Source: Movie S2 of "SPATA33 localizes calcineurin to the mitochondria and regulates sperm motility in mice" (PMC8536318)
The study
The authors search for testis-enriched mouse proteins carrying a motif that can bind calcineurin, a calcium-dependent phosphatase with a sperm form. They make mice mutant for candidate genes with CRISPR/Cas9 and examine their sperm and fertility.

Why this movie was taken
Tex43 is one of the candidates. The sperm come from the cauda epididymis of Tex43-4/-4 males, homozygous for a 4-base-pair frameshift deletion (labelled "Tex43 KO" in the frames). They were filmed after 10 min of incubation in TYH medium, with a high-speed camera on an upright microscope. Movie S1 is the heterozygous control. Single panel, greyscale, cells bright on a dark background; no fluorescent marker is described, and the illumination method is not stated. Recorded at 200 frames per second (5 ms apart) and played at 20 frames per second (1/10 speed); 160 frames would cover about 0.8 s if none were dropped. No scale bar or clock.

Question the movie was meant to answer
How do the flagella of sperm from these mutant males move, including the midpiece (the part of the flagellum that carries the mitochondria)?

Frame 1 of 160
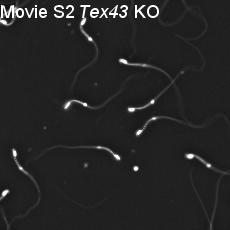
These are mature mouse sperm, each built to push a hooked, DNA-packed head with one long flagellum. Dynein motors slide the axoneme's microtubule doublets, and regulated sliding becomes bends that travel toward the tail tip. Behind the head, the midpiece wraps the axoneme and outer dense fibres in mitochondria. Here it appears brighter than the thin principal piece beyond, probably because the mitochondrial sheath scatters more light. The bead partway down most tails is probably the cytoplasmic droplet, a remnant of sperm formation, near the end of the midpiece. It makes a useful landmark.

Calcium signalling tunes the beat. In other work, male mice lacking sperm calcineurin are infertile, and their sperm swim poorly because the midpiece is inflexible (PMC5260884). The test is whether losing TEX43, a candidate calcineurin-binding protein, has a similar effect. At 10 min in TYH, which supports capacitation, most sperm would normally show activated rather than hyperactivated motility.

The mutant males have produced sperm with heads, midpieces and long tails. Several midpieces are curved, one strongly arched just behind the head, and the principal pieces carry bends of differing shape, as expected of cells caught at different beat phases. But a rigid midpiece can also hold a fixed curve, so only reversal of these bends over time will show flexibility.

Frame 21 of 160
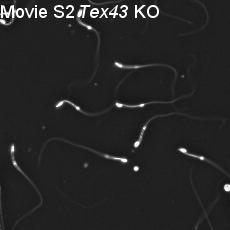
The midpieces of these mutant sperm are bending actively and reversing, which the still frame could not show. The cell with the strongly arched midpiece straightens, bows gently the other way, then arches again within about 100 ms, so it beats at roughly 10 cycles per second if no frames were dropped. Its nearest neighbour also swings from one curvature to the other and back. As dynein activity probably alternates between opposing sides of the axoneme, each midpiece bend passes into the principal piece, where the trough beyond the droplet moves tailward. Both cells advance head first.

Rolling of a rigid, curved cell could mimic a reversal in projection. In other work mouse sperm often roll in step with the beat (PMC4354980), and some heads here do change apparent width. A stiff midpiece would not pass its own curvature into the principal piece, though, so the bends leaving these midpieces favour true flexing. Losing TEX43 has therefore not stiffened them as losing sperm calcineurin does; subtler defects need the heterozygous control. Two faint tails lie still, one gently curved and one nearly straight, with no head or midpiece in focus, so they say nothing about midpiece stiffness.

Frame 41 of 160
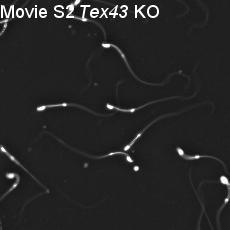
The same midpieces complete another bending cycle, so their flexibility is sustained and repeats. The leading cell returns to its arch after about 85 ms and its neighbour to its opposite bow after about 100 ms, keeping the rate near 10–12 cycles per second. In the leader, a trough just beyond the droplet travels tailward while the next, opposite bend grows behind the head. Between matching phases this cell advances by roughly half a midpiece length, so the waves produce thrust.

Both cells arch deeply one way but only gently the other; unequal dynein-driven sliding on the two sides probably explains this, though rolling could contribute.

Flexing also extends to other cells. The uppermost swimmer holds a nearly straight midpiece, then bends it deeply and reverses it within about 50 ms, turning its head. The lower, right-facing cell starts straight, bows one way at about 50–60 ms and arches the opposite way by about 85 ms. The cell near the far edge flexes shallowly to either side about every 45 ms before bending deeply close to its head. These uneven beats argue against rigidity, although the far-edge head changes apparent width and so probably rolls as well.

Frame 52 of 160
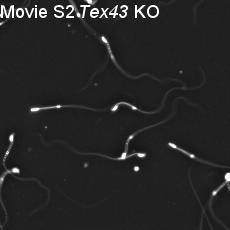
Alternating bends keep forming in these mutant midpieces, now in most of the swimmers that can be followed. The clearest case is the sharply hooked cell near the edge: within about 50 ms its midpiece unbends, passes through straight and curves the opposite way, turning its head right round. A half-cycle of that length fits the earlier estimate of about 10 beats per second. In the central cell, the midpiece trough flattens within about 20 ms, then an opposite arch starts just behind the head and deepens over the next 35 ms, while a trough occupies the principal piece beyond the droplet. That sequence is hard to explain by a rigid cell rolling and probably reflects dynein activity switching sides, with the earlier bend passing tailward.

Straight midpieces are not locked either: the cell beside the hooked one and the downward-facing central cell both bend after starting straight, the latter only at the end. The foremost cell flexes only shallowly but does reverse, from a slight trough to an arch behind the head within about 20 ms; its narrowing head suggests it is also rolling.

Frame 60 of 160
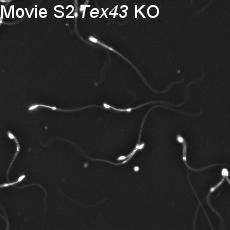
The mutant sperm pass through another part-cycle, and the central cell shows a midpiece bend becoming a tail wave. It keeps its arch for about 15 ms with only slight relaxation, then flattens and bows the other way over the next 20 ms or so. As it reverses, the arch reappears beyond the droplet in the principal piece, and the trough ahead of it moves further tailward. The midpiece therefore both generates and transmits bends, which needs it to be compliant in both directions.

The cell with the long straight midpiece does the same: it curves, then straightens and bends slightly the other way while a deep bend forms just past its droplet. Its head also broadens, so some rolling probably accompanies the flexing.

The leading cell passes from a shallow bow into an arch as its neighbour does the reverse, so each flagellum keeps its own rhythm rather than being bent by shared flow. The two crossing cells also reverse curvature, though their overlapping midpieces become hard to separate.

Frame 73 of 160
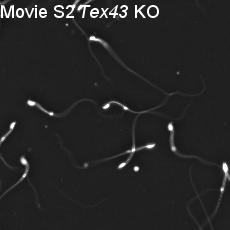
The mutant midpiece can bend sharply right behind the head and then release that bend down the tail. The upward-facing cell beside the crossing pair shows this best: over about 20 ms its midpiece curls into a hook that swings the head sideways, and about 15 ms later it is nearly straight. It then bows the opposite way, while the hook's curvature reappears beyond the droplet and moves tailward. Its head narrows, so some rolling is likely, but rolling alone would not carry a bend along the flagellum. Fast unbending probably combines dynein sliding on the opposite side with elastic recoil of a compliant midpiece.

The leading and central cells exchange curvatures at different speeds. The leader deepens its arch for about 20 ms, straightens over the next 20 ms and is in a trough by about 50–55 ms, whereas the central cell turns its trough into an arch within about 30 ms and then holds it. The crossing cells, now separable, confirm a real reversal: one midpiece goes from trough to arch, then almost straight. The uppermost midpiece bends behind its head while its droplet blurs, suggesting it swings out of focus as part of a three-dimensional beat.

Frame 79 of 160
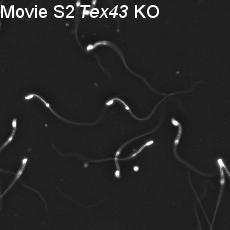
In these mutant sperm the midpiece sets up the next beat while the previous bend is still travelling down the tail. The leading cell shows this best: within about 20 ms its slightly bowed midpiece curls into an arch behind the head, while the trough beyond its droplet broadens and moves more than a midpiece length tailward by 30 ms. Dynein sliding has probably switched sides at the base, with the older bend still being passed along the axoneme.

The central cell is in a slower phase, keeping and slightly deepening its arch throughout while the trough beyond the droplet deepens. A held curve of this kind could look rigid in a snapshot, but the same cell has reversed before, so it probably reflects a pause near peak bend.

The hooked edge cell straightens within about 15 ms, and the upward-facing cell near the crossing pair reverses curvature. At the far edge, one bright head mass bears two midpieces that spread into a V, so two sperm probably sit head to head there. Both midpieces stay nearly straight as the heads tilt, so their flexibility cannot be judged here.

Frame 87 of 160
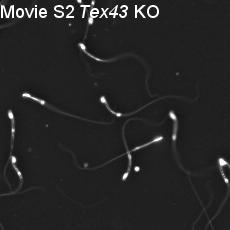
The central cell's held arch was a pause at peak bend and not stiffness. It flattens within about 15–20 ms, then curls into a deep opposite trough by 40 ms, swinging the head round. The uppermost cell reverses over a similar time, and its arch passes into the principal piece while the new opposite bend occupies the midpiece. Dynein sliding has probably switched sides at the base while the older bend travels on.

The speed is uneven within a beat. The upward-facing cell tightens its hook for about 25 ms, then nearly straightens in 15 ms; the lower near-edge cell goes from almost straight to sharply hooked in about 15 ms, then partly unfolds. Sliding plus elastic recoil of a compliant midpiece could explain such fast changes. The downward-facing crossing cell also reverses, with a deep bend beyond its droplet.

The leading cell straightens within 15 ms and stays nearly straight afterward. Given its earlier reversals, this is probably a beat phase, with rolling possibly hiding some curvature, rather than rigidity.

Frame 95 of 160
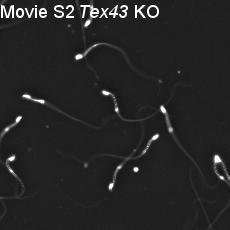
The mutant midpiece can carry two opposite curvatures at once, so it flexes locally along its length. In the central cell the trough opens over about 15–20 ms and shifts past the droplet into the principal piece. The midpiece then becomes S-shaped, and by 40 ms a new opposite bend curls just behind the head and turns it. Sliding has probably switched sides at the base first, with the distal midpiece following. The right-facing member of the crossing pair also goes from nearly straight to S-shaped. Rolling of a rigid midpiece could not easily produce this sequence.

The uppermost cell reverses more uniformly, from trough through nearly straight at 10–15 ms to a broad arch, as the old trough runs tailward. The downward-facing crossing cell hooks its midpiece within 20 ms and releases it as quickly.

The leading midpiece bows only slightly and the upward-facing one stays almost straight after unbending, although both principal pieces continue to change shape. These are probably low-curvature phases, given their earlier reversals.

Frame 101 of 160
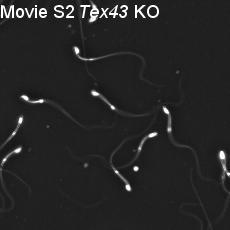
The two midpieces that looked nearly straight start bending again, so those were low-curvature phases of the beat, not stiffness. The upward-facing cell stays straight for about 15–20 ms, then bows just behind its head while an opposite bend deepens beyond its droplet. The leading cell gradually forms a shallow trough.

The downward-facing crossing cell shows a bend leaving the midpiece. Its midpiece curves within 10–15 ms, swinging the head sideways, and by 30 ms it is almost straight, with the curvature now beyond the droplet. Dynein-driven sliding is probably carrying this bend along a compliant flagellum; rolling alone would not shift it tailward. The uppermost cell reverses from arch to trough, passing through nearly straight at about 15 ms, as its old arch moves down the tail.

The central cell holds its S-shape for about 20 ms, then straightens within roughly 10 ms. Elastic recoil may help this quick release, though the movie cannot separate it from active sliding.

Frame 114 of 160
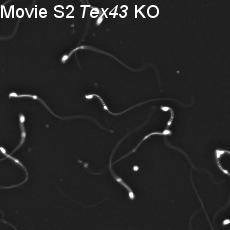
These mutant midpieces again hold a bend and then reverse it quickly. The uppermost cell keeps and tightens its trough for about 30 ms, becomes nearly straight within the next 15 ms, and forms an opposite arch by 65 ms, while the old trough appears well down the principal piece. Dynein activity has probably switched sides at the base, with elastic recoil perhaps helping the fast unbending.

The downward-facing crossing cell bends one way within 10–20 ms, straightens, and returns to nearly its starting shape by 55–65 ms. That implies roughly 15 cycles per second, so the earlier 10–12 per second does not apply to every cell or beat. The leader goes from trough through straight to a shallow arch, while the central cell curls sharply behind its head above an opposite bend beyond its droplet.

The upward-facing cell instead tightens its hook throughout. This is probably a prolonged bending phase, since a midpiece that is still increasing its curvature is not rigid.

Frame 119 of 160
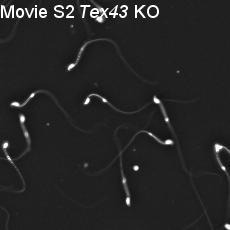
The tightly hooked upward-facing cell now releases its bend, confirming that its hook was a prolonged phase of the beat and not a locked midpiece. It holds the hook for about 10 ms, then opens to nearly straight over the next 15 ms, swinging the head round. Little of that curvature appears just beyond the droplet, so the midpiece seems to unbend largely in place. Opposing dynein sliding plus elastic recoil could do this, although the narrowing head suggests rolling may hide some curvature.

Three others instead pass their bends on. In the leader, the uppermost cell and the right-facing crossing cell, an arch moves into the principal piece within 25 ms while an opposite bend forms behind the head. Dynein activity has probably switched sides at the base before the older wave has left the tail. The central cell's bend spreads from just behind the head along the midpiece, and the downward-facing cell curves its midpiece, then straightens it.

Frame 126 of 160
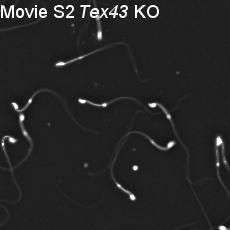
The mutant midpieces reverse without any hold here: the central cell's sharp arch opens to nearly straight in about 10–20 ms and becomes a trough by 35 ms, while an arch appears just beyond its droplet in the principal piece. Dynein sliding has probably switched sides at the base before the older bend has run out, as in earlier cycles.

The uppermost cell builds a trough behind its head over about 15–25 ms, then straightens within 10 ms. Its older arch moves tailward and sharpens in the principal piece, so the midpiece can be straight while the tail is strongly bent. Two other midpieces do the opposite: the upward-facing cell and the lower near-edge cell bend from nearly straight, swinging their heads sideways. For the upward-facing cell, this confirms that its straight midpiece was a beat phase.

The leader and right-facing crossing cell only deepen their troughs. The downward-facing crossing cell bends its midpiece within about 20 ms, swinging its head aside, and is nearly straight again by 35 ms, with a broad curve now beyond its droplet.

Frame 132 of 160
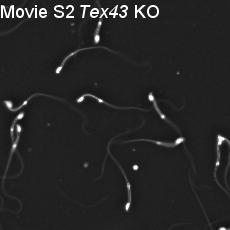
The mutant midpieces reverse quickly again, and the central cell now completes a fast full beat. Its trough persists for about 10 ms, becomes S-shaped at about 15 ms, then gives way to an arch by 20 ms, as the trough passes beyond the droplet. This arch peaks about 70 ms after the previous one, suggesting roughly 14 cycles per second, faster than the early estimate. Dynein sliding has probably switched sides near the head first.

The uppermost cell bends from straight into an arch that appears within about 10–15 ms and keeps deepening, turning its head, while its older, sharp tail bend flattens and runs out. The downward-facing crossing cell also bows its midpiece opposite to the broad curve moving tailward.

The upward-facing and lower near-edge cells unfold their hooks in 15–20 ms, so those bends were not fixed; elastic recoil may help. The leader instead holds its trough for about 25 ms before its head swings outward and broadens, so rolling may explain part of this late change.

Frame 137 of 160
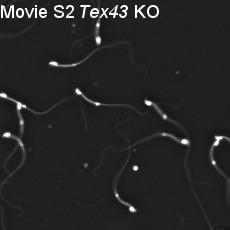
Nearly every mutant swimmer that can be followed reverses or rebends its midpiece within 25 ms. The uppermost cell goes from arch to almost straight in about 10 ms and to trough by 15–20 ms, turning its head while the old arch moves down the principal piece. The leader's trough flattens over 10 ms and reappears beyond the droplet, deepening there as the midpiece bows slightly the other way. Its late head swing therefore included real flexing, whatever rolling added.

The central cell holds its arch for 10 ms, straightens by 15 ms and forms a trough by 25 ms, again suggesting a hold followed by fast release as dynein sliding switches sides. Both crossing cells also reverse, the downward-facing one ending deeply bent near its droplet. The lower near-edge cell hooks again within about 15 ms of being nearly straight, so its midpiece bends as readily as it unfolds.

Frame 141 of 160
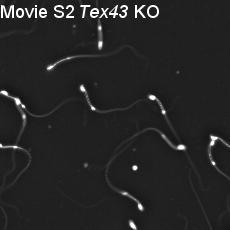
Within 20 ms, several mutant midpieces hand their bends to the principal piece, and some begin the opposite bend behind the head. The right-facing crossing cell's arch slides past its droplet while a trough forms at its neck, and its downward-facing partner flattens in about 10 ms, then bows slightly the other way as a deep curve occupies the tail beyond. Dynein sliding has probably switched sides near the head first.

The central cell's trough holds for about 5 ms, then concentrates at the droplet, leaving the midpiece nearly straight. The lower near-edge hook also opens as its curvature shifts tailward. The uppermost cell reverses fastest, from trough to slight arch within 10 ms, though its narrowing head means rolling may contribute.

The upward-facing cell instead bends from nearly straight into a hook. The leader changes little, and a cell entering head-first near the title stays straight, too briefly to judge its flexibility.

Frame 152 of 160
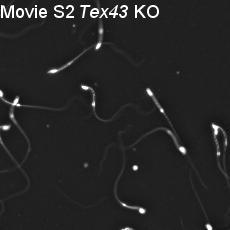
The mutant midpieces run through most of another cycle. The downward-facing crossing cell hooks its midpiece within about 20 ms, straightens over the next 10 ms, and by 45 ms curves the opposite way with a deep bend just beyond the droplet, still present at 55 ms. Its hook peaks about 65–70 ms after its previous one, or roughly 15 cycles per second, again faster than the first estimate of 10. The right-facing partner deepens its neck trough for 20–25 ms, nearly flattens in 10 ms, then forms an arch. A switch in dynein sliding probably drives both reversals, with elastic recoil perhaps helping the quick unbending.

The central cell curls an arch behind its head by about 30 ms and holds it while an opposite bend deepens beyond the droplet. The upward-facing hook opens within 20 ms, and its midpiece then stays straight, as in its earlier low-curvature phases. The uppermost cell hands its arch to the principal piece, although its narrowing head suggests some rolling. The cell near the title tilts its head only at the end, so its midpiece flexibility remains uncertain.

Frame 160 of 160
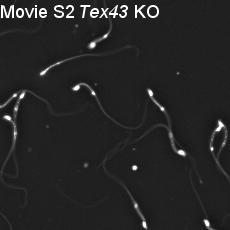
These mutant midpieces stay flexible to the last frame. The lower near-edge cell shows it most clearly: its hook opens to nearly straight in about 15–25 ms, then bends the opposite way by 40 ms, pointing its head to the other side. The right-facing crossing cell and the uppermost long-tailed swimmer also reverse, while the upward-facing midpiece goes from straight to gently bowed. The central cell keeps its arch, but the trough beyond it broadens and moves tailward, so its axoneme is still passing waves. The downward-facing crossing cell straightens by about 10 ms, bows the opposite way by 20–25 ms and is nearly straight again at the end, as its deep bend shifts away from the droplet.

The cell near the title, uncertain until now, bends its midpiece and then the tail around its droplet, swinging its head aside within about 15 ms. Its broadening head suggests some rolling too.

Across the movie, losing TEX43 does not give the stiff midpiece known from sperm lacking sperm calcineurin. TEX43 is probably not essential for that flexibility, though subtler defects, hyperactivation and fertility need other tests.

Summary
Each sperm bends its flagellum as dynein slides axonemal doublets, probably alternating between opposing sides, and the bends travel tailward as thrust. Within the first 100 ms, the leading *Tex43*-mutant cell and its neighbour reversed midpiece curvature and returned near their starting shapes, about 10 cycles per second. By 295 ms, the central cell was passing its midpiece arch beyond the bead into the principal piece. Some beats paused near peak bend and then released: the central cell held its arch at about 360–390 ms, then reversed within 40 ms. At about 470 ms its midpiece was S-shaped, bending locally in both directions. Some later cycles took about 60–75 ms, roughly 13–17 per second. The central midpiece changed the sign of its curvature about 15 times in 0.8 s. Midpieces that looked straight usually bent again, and flexing lasted to 795 ms. The central cell gained about two and a half midpiece lengths, while two faint tails lay still. Rolling accompanied some beats. Times assume no dropped frames; no frames are repeated.

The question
These mutant sperm have actively beating flagella with flexible midpieces that bend both ways and pass bends into the principal piece. For gross midpiece flexibility the answer is clear: reversals appear in frames 1–21, bend transfer in frames 52–60, opposite curvatures within one midpiece in frames 87–95, and a fast full beat in frames 119–132. Rolling of a rigid midpiece would not explain these sequences. In the study's stiff-midpiece mutant (*Spata33*, Movie S4), a well-isolated cell kept one midpiece curvature for roughly 240–250 ms and then showed the opposite one after its head narrowed, as expected of a roll, whereas the midpieces here usually reverse every 30–60 ms. The heterozygous control (Movie S1) also shows midpieces reversing, some within 50–80 ms per cycle. TEX43 therefore seems unnecessary for this flexibility, unlike sperm calcineurin in other work, where its loss leaves the midpiece inflexible and males infertile (PMC5260884). The movie answers only partly whether the beat is fully normal: few cells, 0.8 s, and no test of hyperactivation or fertility.

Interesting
1. Most swimmers carry a bright bead near the midpiece end, probably a retained cytoplasmic droplet, which moves toward the annulus during epididymal maturation (PMC9941515). The same bead is on most heterozygous sperm in Movie S1 and on *Spata33* mutants in Movie S4, so it is not a TEX43 effect; I am fairly sure of its identity. Confirm it by DIC or electron microscopy, count it in all genotypes, and compare midpiece bending with and without it.

2. Two sperm near one edge seem joined at their heads, with separate midpieces, by about frame 76 and still at frame 160 as the pair advances. Their midpieces spread straight, then bow apart by about frame 90, so both still flex. This is probably head-to-head agglutination, though overlap is possible; I am moderately sure. Two sperm in Movie S4 also meet and stay head to head, so it need not reflect TEX43 loss. Track pairs for longer, count them in controls, and test separation with gentle flow.

3. Some midpieces hold one curvature, then unbend within 10–20 ms, and several arch more deeply one way (in the central cell, about 60° against 25°). Stored elastic energy or uneven dynein activity could cause this; the pattern is visible, the mechanism speculative. Trace three-dimensional curvature in both genotypes, alter calcium, and measure passive recoil in demembranated sperm.

